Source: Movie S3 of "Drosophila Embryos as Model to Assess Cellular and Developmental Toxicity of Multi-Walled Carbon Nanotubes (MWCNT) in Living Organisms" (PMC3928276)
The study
The authors inject multi-walled carbon nanotubes into early Drosophila embryos, at the syncytial blastoderm stage before cells form, and follow the living embryos to test whether nanotubes affect cell division, tissue formation, survival and immune cells.

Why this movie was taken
It looks at haematocytes, the large, migratory phagocytic cells of the innate immune system, in an older embryo. They become active about 600 min after injection (720 min after fertilisation) and take up debris using thin, mobile extensions called filopodia. Green is Jupiter-GFP, which labels microtubules and outlines cells; red is nanotubes labelled with the dye DiI, injected in DMSO/water. The three white arrowheads at the start mark haematocytes. Single-panel live confocal recording. The caption gives 103 min at one frame per min, but the file has 49 frames, so the interval between file frames is uncertain. Scale bar stated as 10 µm; no clock is visible in the two frames seen.

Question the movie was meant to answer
How do haematocytes behave around nanotubes in the living embryo?

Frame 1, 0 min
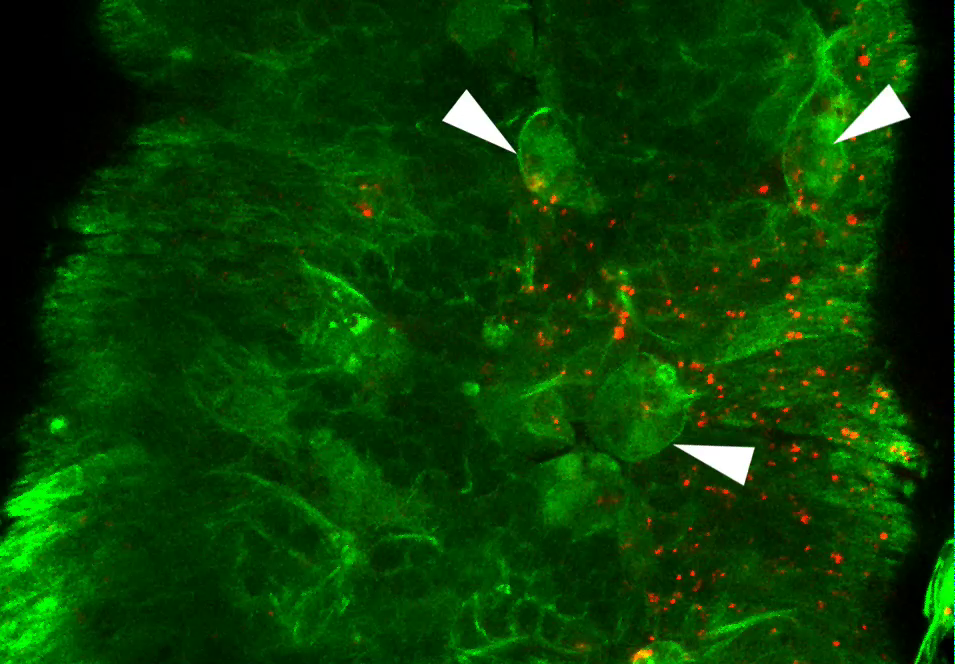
Haematocytes, the embryo's macrophages, are sitting in tissue already loaded with nanotubes, and the question is whether they stay mobile and take them up. In Drosophila generally, these cells arise in the head mesoderm, disperse through the embryo, probe with actin-rich protrusions and engulf apoptotic corpses and foreign matter. Jupiter-GFP reports their microtubules, so the finest filopodia may go unseen.

The three marked haematocytes stand out as large, rounded or oval bodies against the surrounding tissue, whose cells along the embryo's flanks carry roughly parallel microtubule arrays. The DiI-labelled nanotubes form scattered puncta, concentrated toward one flank, perhaps reflecting where they were injected. Because they entered before cells formed, many were probably enclosed during cellularisation, so a haematocyte may reach them only when they lie between cells or in dying ones.

Contact looks already established: puncta cluster at one end of one haematocyte and overlap the other two, although a single optical view cannot separate engulfed material from material above or below. The haematocyte nearest the centre has a short, pointed projection facing the nanotube-rich tissue, possibly a probing extension, and a bright rounded structure beside it that could be a phagocytic vacuole. Movement and uptake remain to be shown.

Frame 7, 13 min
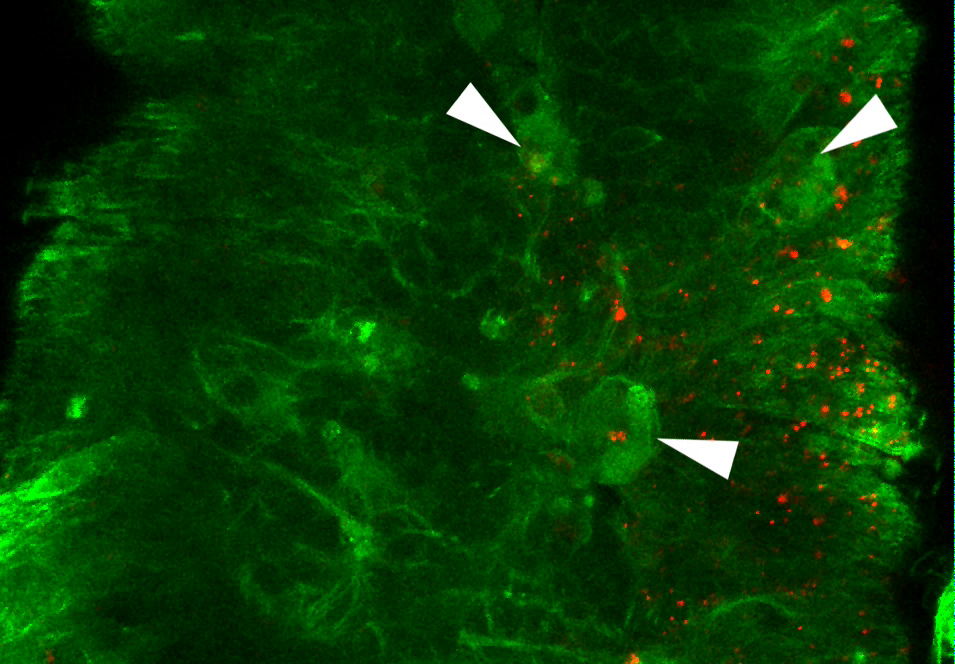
The haematocytes are reshaping while travelling little, and the central one now gives the best evidence of holding nanotubes. A DiI signal within its outline, already distinct by 2 min, becomes a close pair by 13 min and stays with the cell as it narrows and shifts slightly inward, while surrounding puncta rearrange. That fits cargo in a phagosome, with the pair appearing as vesicles separate or turn; no engulfment is visible, so uptake may predate the movie. The rounded Jupiter-GFP-rich body also keeps its place at the cell's edge, supporting a vacuole or an attached cell fragment.

This cell's pointed projection disappears within the first few minutes, consistent with transient probing, though focus could also hide it. The flank haematocyte alternates between elongated and rounder forms, presumably as its cytoskeleton remodels, and the upper one keeps DiI signal at its nanotube-facing end. An unmarked rounded neighbour beneath the central cell shrinks from view, by migration, breakdown or loss of focus.

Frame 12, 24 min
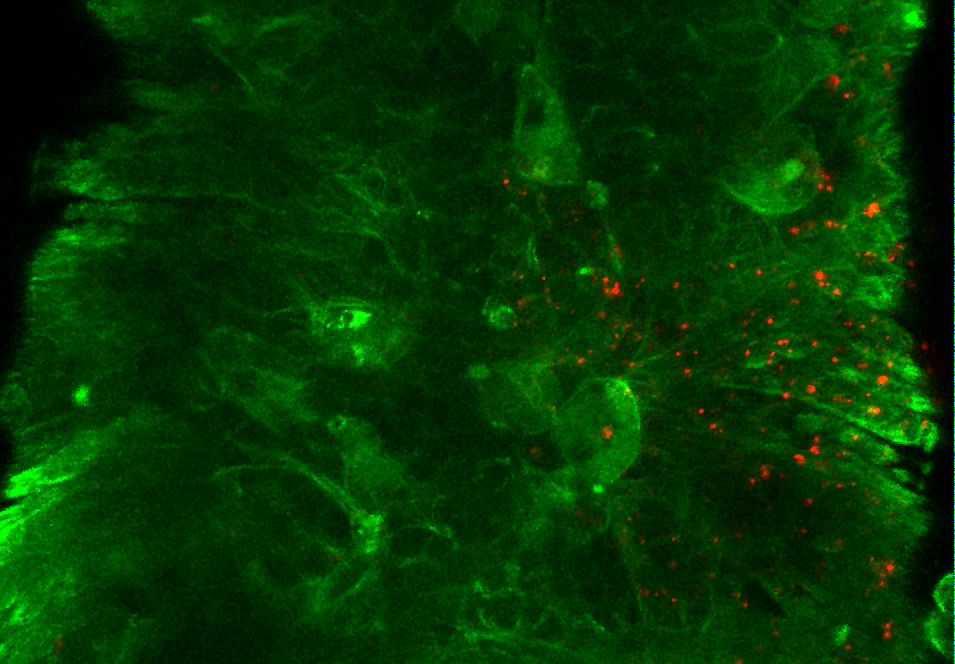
The haematocytes are probing from nearly fixed positions, and the central one sends out the clearest extensions so far. By 19-21 min, fine curved processes fan from its flank-facing side into the nanotube-rich tissue; by 24 min they are gone and the cell has a smooth edge with a Jupiter-GFP-rich rim. Their visibility suggests that some contain microtubules, although actin probably drives them. A DiI spot touches this edge at 17-19 min, and faint signal later overlaps the bright body there: possible capture, but not demonstrated uptake. The internal DiI pair condenses to one spot, as clustered or rotated phagosomes would.

The flank haematocyte gathers microtubules into a curved band along its inward side, with fine fibres beneath it, while a nanotube cluster comes to lie against its opposite edge. A dark, faintly DiI-positive compartment nearby could be a vacuole. The upper cell tapers to a point around a clear compartment and keeps weak DiI signal at its base, showing continued shape change with little travel.

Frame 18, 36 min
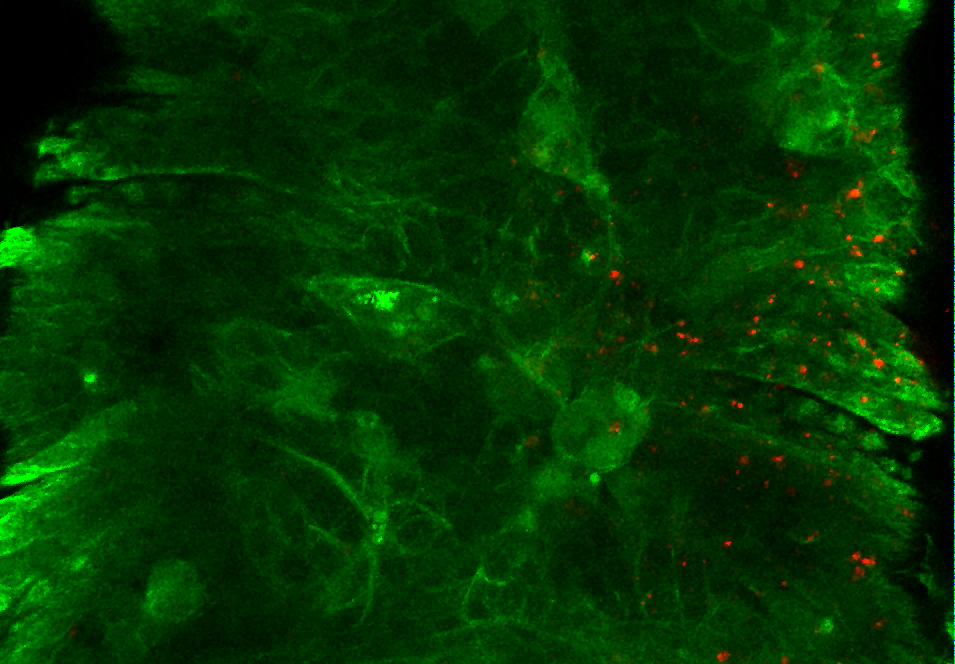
The haematocytes are now moving as well as probing. The flank cell shifts along the flank by about half its own width, elongating at 28-32 min before becoming ragged and rounder. In doing so it slides across the nanotube cluster it touched at 24 min: the cluster lies within its outline at 26-32 min, then is left outside, behind the cell, by 34-36 min. Overlap with a cell is therefore not the same as capture.

An unmarked cell opposite, probably another haematocyte, polarises most clearly. It puts out spiky processes at 26-30 min, then draws into a smooth spindle by 36 min and shifts inward, carrying its Jupiter-GFP-rich inclusions. These lack obvious DiI and may be engulfed cell debris.

The central cell rounds up but keeps its DiI spot, strengthening the case for internal cargo. It sends a brief fine process toward the flank at about 32 min. From about 28 min a straight strand, running along the edge of a rounded neighbour, meets its inward side; either cell could own it. The upper cell loses its clear compartment from view and lengthens toward a small body at its base. Holding nanotubes has not visibly stopped the central cell remodelling.

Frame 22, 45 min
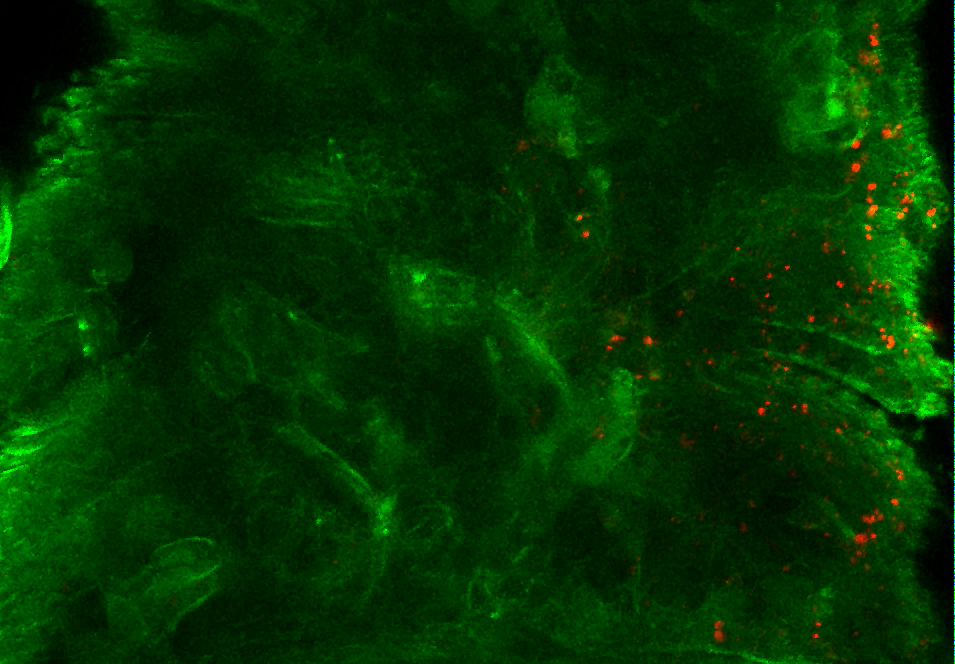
The haematocytes keep probing and reshaping until 43 min; then the whole tissue appears to shift at once, nanotubes included. That suggests an embryo movement or a new focal depth, so the central cell's sudden narrowing at 45 min is not good evidence of contraction.

The spindle-shaped cell makes the main new contact. It creeps toward the central cell's strand, its inclusions travelling with it, and by 39-43 min its leading microtubule bundle runs into the strand's splayed inner end. Colliding haemocytes are known to align their microtubules in this way (PMC4398973), so it may be meeting another haemocyte's arm.

Before the shift, the central cell holds its DiI spot through 43 min, and a faint one remains afterward, consistent with stable phagosomal cargo. Its flank-facing process at 41 min is short-lived, whereas the strand persists for the whole interval, so it is unlikely to be a transient filopodium. The upper cell extends a fine point from its base at 39 min, then rounds around a clear compartment by 43 min. An unmarked cell near the opposite flank, probably another haematocyte, elongates from a round form and gains a microtubule-rich edge without obvious DiI, so such remodelling need not depend on nanotube cargo. No new engulfment is visible.

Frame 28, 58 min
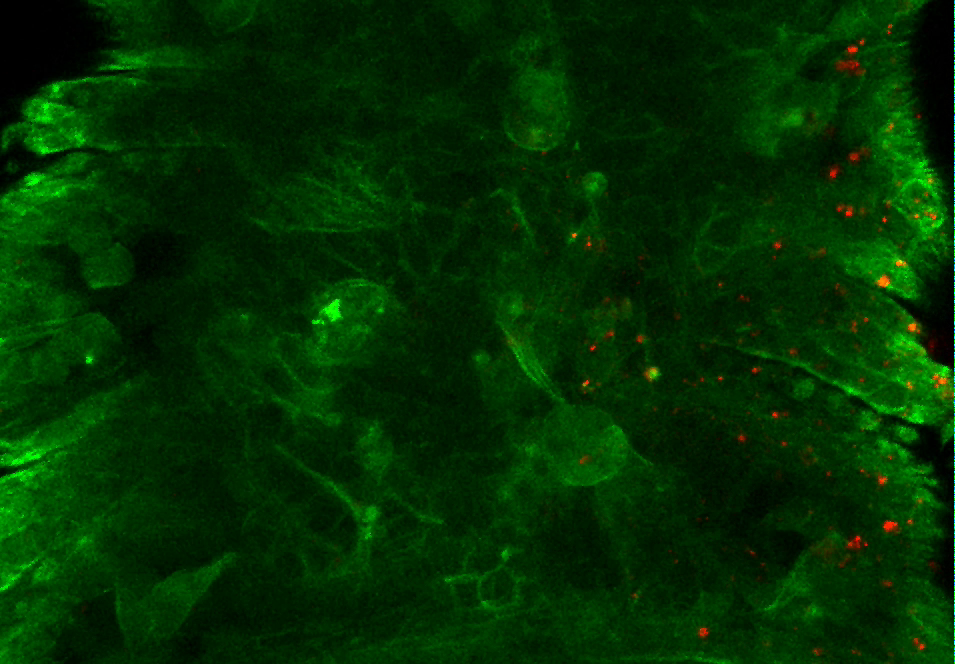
The haematocytes settle into different behaviours after the brief tissue-wide shift. The central cell is round again by 47 min and stays so, which supports reading its sudden narrowing as a focus or embryo movement. It keeps its DiI spot throughout, as expected for stable phagosomal cargo, and still sends fine processes toward the flank, at 52-58 min.

The spindle-shaped cell does the migrating. From about 49 min it reverses, retreating from the strand toward the opposite flank by roughly its own width and rounding up by 58 min. This resembles contact inhibition of locomotion, in which colliding haemocytes align microtubules, stop and separate about 2 min later (PMC4398973); here the reversal takes longer, so the match is tentative. Its Jupiter-GFP-rich inclusions travel with it and look larger and brighter, perhaps merging phagosomes or simply better focused. The strand stays behind, touching the central cell.

The unmarked cell near the opposite flank draws out a tapered arm by 56-58 min, without obvious DiI. A small round body near the central cell carries both Jupiter-GFP and DiI from 47 min on, possibly a nanotube-loaded cell fragment, but no haematocyte visibly engulfs it. The flank haematocyte fades, probably leaving focus.

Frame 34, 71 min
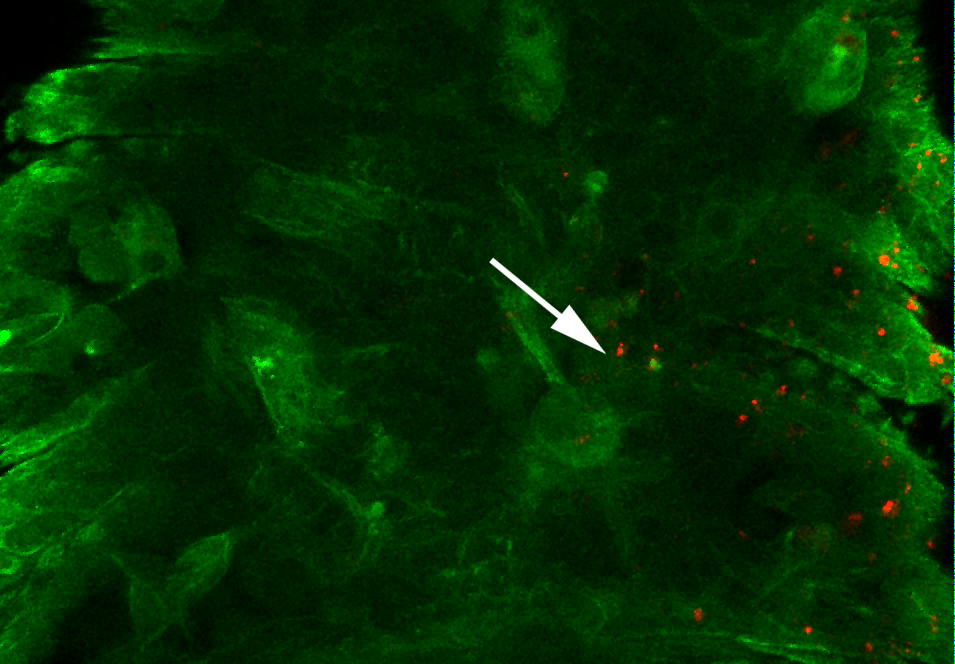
The haematocytes are migrating and reshaping more than before. The flank haematocyte marked at the start comes back into clear view, throws out a long tapered process inward at 62 min, then loses it and advances along the flank, becoming a large oval by 67-71 min. A faint DiI compartment moves with its Jupiter-GFP-rich inclusion at 58-62 min, as expected for a nanotube-loaded phagosome.

This cell also meets a brighter nanotube cluster. It pushes against it at 60-62 min, and by 67 min the cluster lies within its outline. That could be engulfment, but the cluster keeps its position relative to others nearby and dims with them, so the cell has more probably slid over it.

The inclusion-bearing cell moves farther from the strand and stretches out. Its inclusions separate at 60-64 min, then regroup, so clustering explains their earlier enlargement better than fusion.

At the opposite flank, a broad cell becomes visible against rounded bodies, gaining a clear vacuole and, by 71 min, a pointed process. It may be pressing on neighbouring cells or wrapping debris, though changing focus contributes. The upper cell lengthens around a clear compartment. The central cell blurs but keeps its DiI spot. The authors' arrow marks nearby puncta, where no capture is visible yet.

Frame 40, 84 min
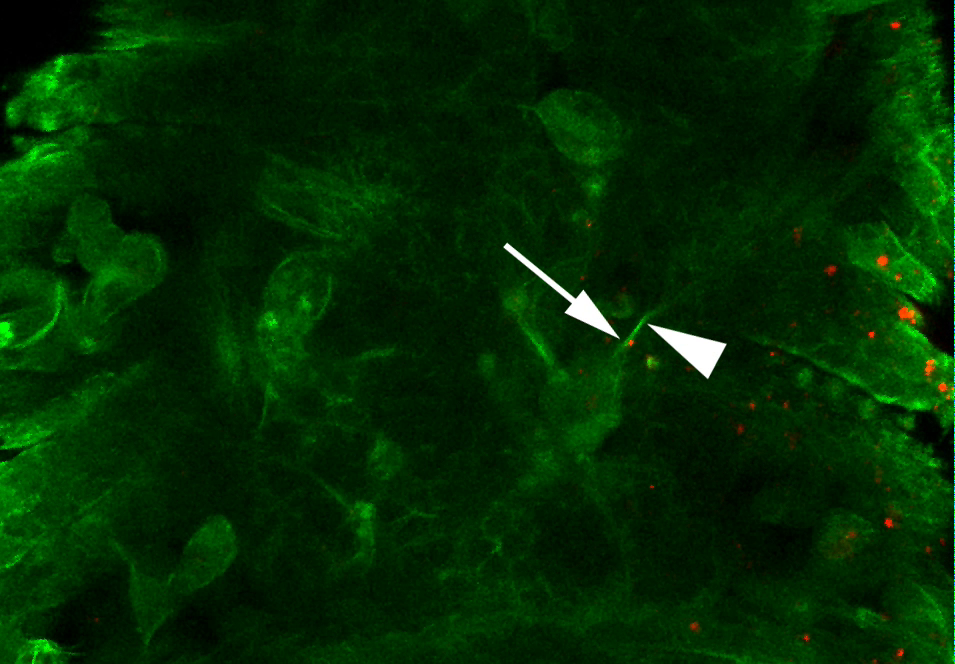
The central haematocyte now builds the clearest probing process yet, directly beside nanotubes. A short Jupiter-GFP-positive segment appears at the authors' arrowhead by 82 min; by 84 min it is a straight filopodium, about a cell diameter long, joined to a cell body that has tapered toward it. Microtubules probably stiffen its shaft, with actin driving extension. A DiI punctum lies along the shaft, and the process reaches past it. The puncta here dim and rearrange at 75-79 min, so this may not be the one marked earlier, and contact is not yet capture. The cell's internal DiI spot has become faint, perhaps through bleaching, focus or vesicle dispersal.

The upper cell swings from elongated to lemon-shaped by 84 min, nearing the small body at its base. The inclusion-bearing cell gains a curved microtubule-rich edge. At the opposite flank, the rounded bodies keep their own outlines, clearest at 75 min, where the broad cell presses against them, so they are probably neighbouring cells. The flank haematocyte travels along the flank and out of view by 79 min. Farther along that flank, a second probable haematocyte with faint internal DiI rounds up beside another nanotube cluster and touches it by 82-84 min; capture is not shown.

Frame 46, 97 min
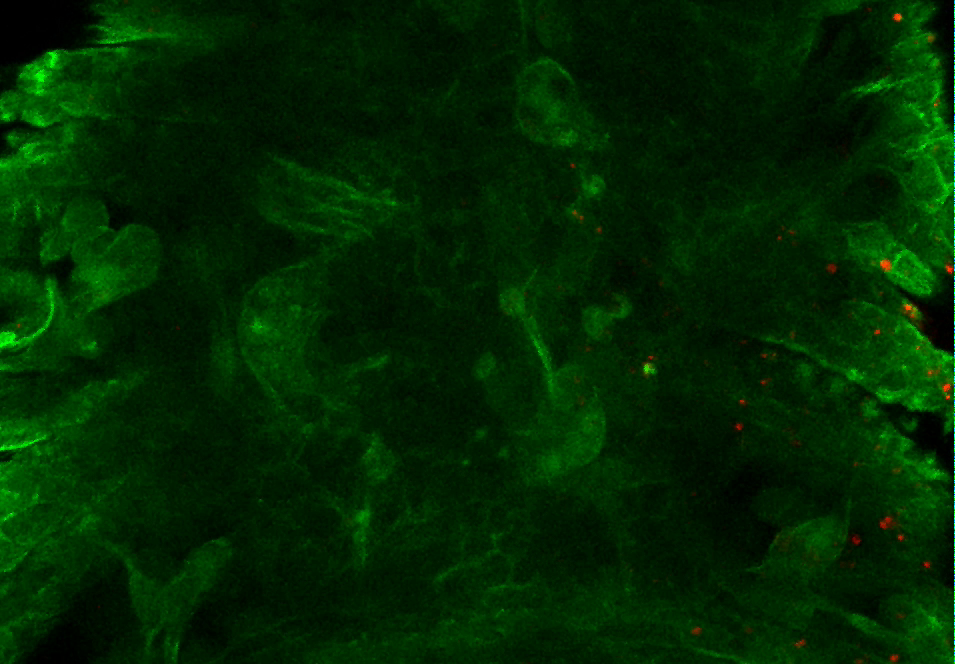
The central haematocyte withdraws its long filopodium almost as soon as it is built: the process is gone by 86 min, although a loss of focus could contribute. DiI puncta are still seen outside the cell, near where the shaft lay, at 86-90 min. A pair sits at the cell's edge beside the inward strand at 90-92 min and is no longer distinct at 94 min; uptake and loss of focus would look the same. The cell body then settles into a crescent with a smooth flank-facing edge, while the inward strand persists. The small body carrying Jupiter-GFP and DiI stays uneaten nearby.

The second cell beside the nanotube-rich flank, which has weak internal DiI, broadens over the adjacent nanotube cluster at 88 min, sends a long tapered process inward at 90-92 min, rounds at 94 min and becomes a spindle with fine tips by 97 min, when a bright punctum lies outside its edge where the cluster was. This looks like overlap rather than capture.

The inclusion-bearing cell stretches to the neighbouring microtubule fan and stays joined to it at 86-94 min, then bows into a crescent. Near the opposite flank, the V-shaped cell loses its rounded tip, and two separate stalks appear at 92-97 min, so it may be two cells pressed together; neither has obvious DiI.

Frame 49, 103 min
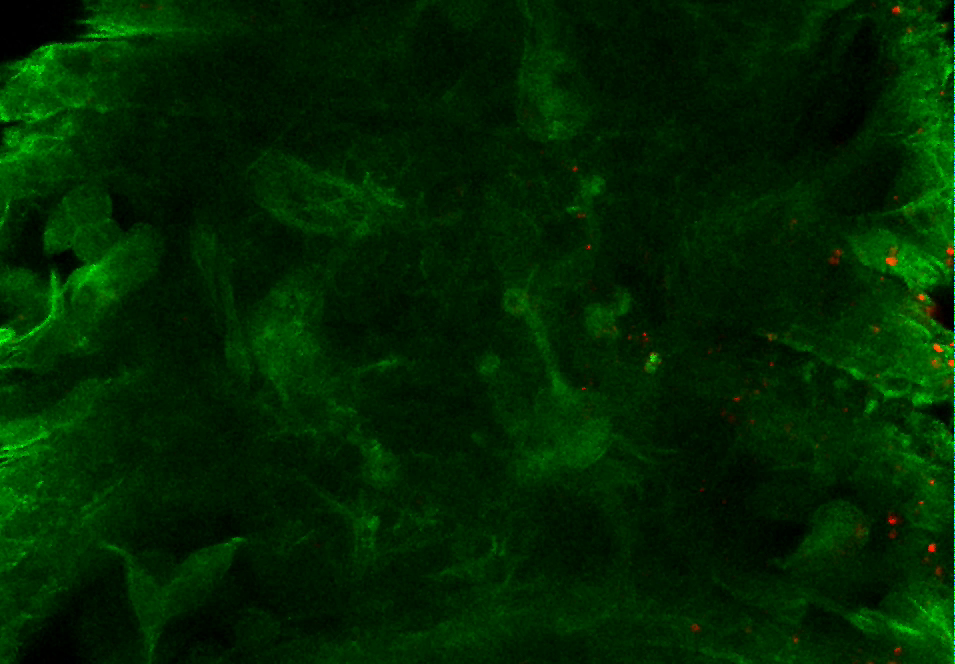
The haematocytes are still remodelling as the movie ends, and the second cell beside the nanotube-rich flank shows why overlap can mimic uptake. At 99 min its fine-tipped spindle becomes an angular body with an arm toward the flank. By 101 min it has rounded, with a distinct DiI cluster inside its flank-facing side, and by 103 min it is a teardrop whose tail points the opposite way and the cluster has dimmed. The cluster at 101 min lies where one already lay at 88 and 97 min, so the cell has probably spread across fixed nanotubes rather than carried them. Its faint, diffuse internal DiI could still be older cargo.

The central cell broadens from its crescent and sends fine processes toward the flank by 103 min; its inward strand persists, flaring where it joins the cell body, and the small nanotube-bearing body stays uneaten. The inclusion-bearing cell loses its bowed shape, while the forked cell sharpens its arms.

Overall, these cells keep probing and changing shape near nanotubes, and the central one apparently holds some, but the movie shows no complete engulfment.

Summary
Embryonic haematocytes are phagocytes that probe with fine extensions, pull targets into phagosomes and carry the cargo. Here Jupiter-GFP shows their microtubules, and DiI marks the nanotubes. At 0 min the cells already touch or overlap nanotube puncta. From 2 min the central cell has a distinct internal DiI spot that travels with it through repeated shape changes, as phagosomal cargo would, fading until it is faint by 77-84 min. Its processes come and go within minutes: a fan at 19-21 min, single processes around 32, 41 and 52-58 min, and one about a cell diameter long at 84 min that is gone by 86. An inclusion-bearing cell creeps inward, meets the central cell's strand at 39-43 min and from about 49 min retreats toward the opposite flank by more than a cell width. The marked flank haematocyte advances along the flank and leaves view by 79 min. A second cell there keeps reshaping to the end.

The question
The movie answers this partly. Haematocytes near nanotubes remain active: they probe (24, 58, 84, 103 min), change shape and sometimes move. Three times a flank cell's outline comes to include a nanotube cluster (26-32, 67-71 and 101 min), but each cluster stays about where it was, so the cells probably slid over nanotubes rather than took them up. The 84 min filopodium has a DiI punctum along it, yet puncta remained outside the cell afterwards. The central cell's travelling spot best supports internalised nanotubes, although a single optical view cannot exclude overlap, and free DiI could also label cell membranes. No complete engulfment appears, and a body carrying both signals stays uneaten from 47 to 103 min. Without a nanotube-free comparison, the movie cannot show whether this behaviour is normal.

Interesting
The central cell keeps a microtubule-rich strand on its inward side from about 28 to 103 min, while its other processes vanish quickly. The inclusion-bearing cell's bundle joins it, then the cell reverses. Colliding haemocytes align microtubules and repel each other, though not when the partner's lamella is static (PMC4398973), so this may be contact repulsion; my confidence is low to moderate. A haemocyte-specific membrane marker, then laser cutting of the strand, would tell who owns it and whether it triggers reversal.

The inclusion-bearing cell's Jupiter-GFP-rich inclusions stay nearly three times brighter than their surroundings to about 82 min, then fall below twice by 103. That is more than general bleaching predicts. Phagosome acidification and digestion of cell debris would do this, as would a change of focus as the cell reshapes; my confidence is low to moderate. An acid-stable red tag beside GFP, with a lysosome marker, would separate these.

DiI-bright area falls by about 98% in the central tissue and 80% along the flank. This could mean clearance or redistribution, but overall Jupiter-GFP signal also drops by about 40%, and a fixed brightness cut-off exaggerates dimming, so bleaching or focal drift is at least as likely. Z-stacks of embryos with and without haemocytes, plus sparsely imaged controls, would test it.

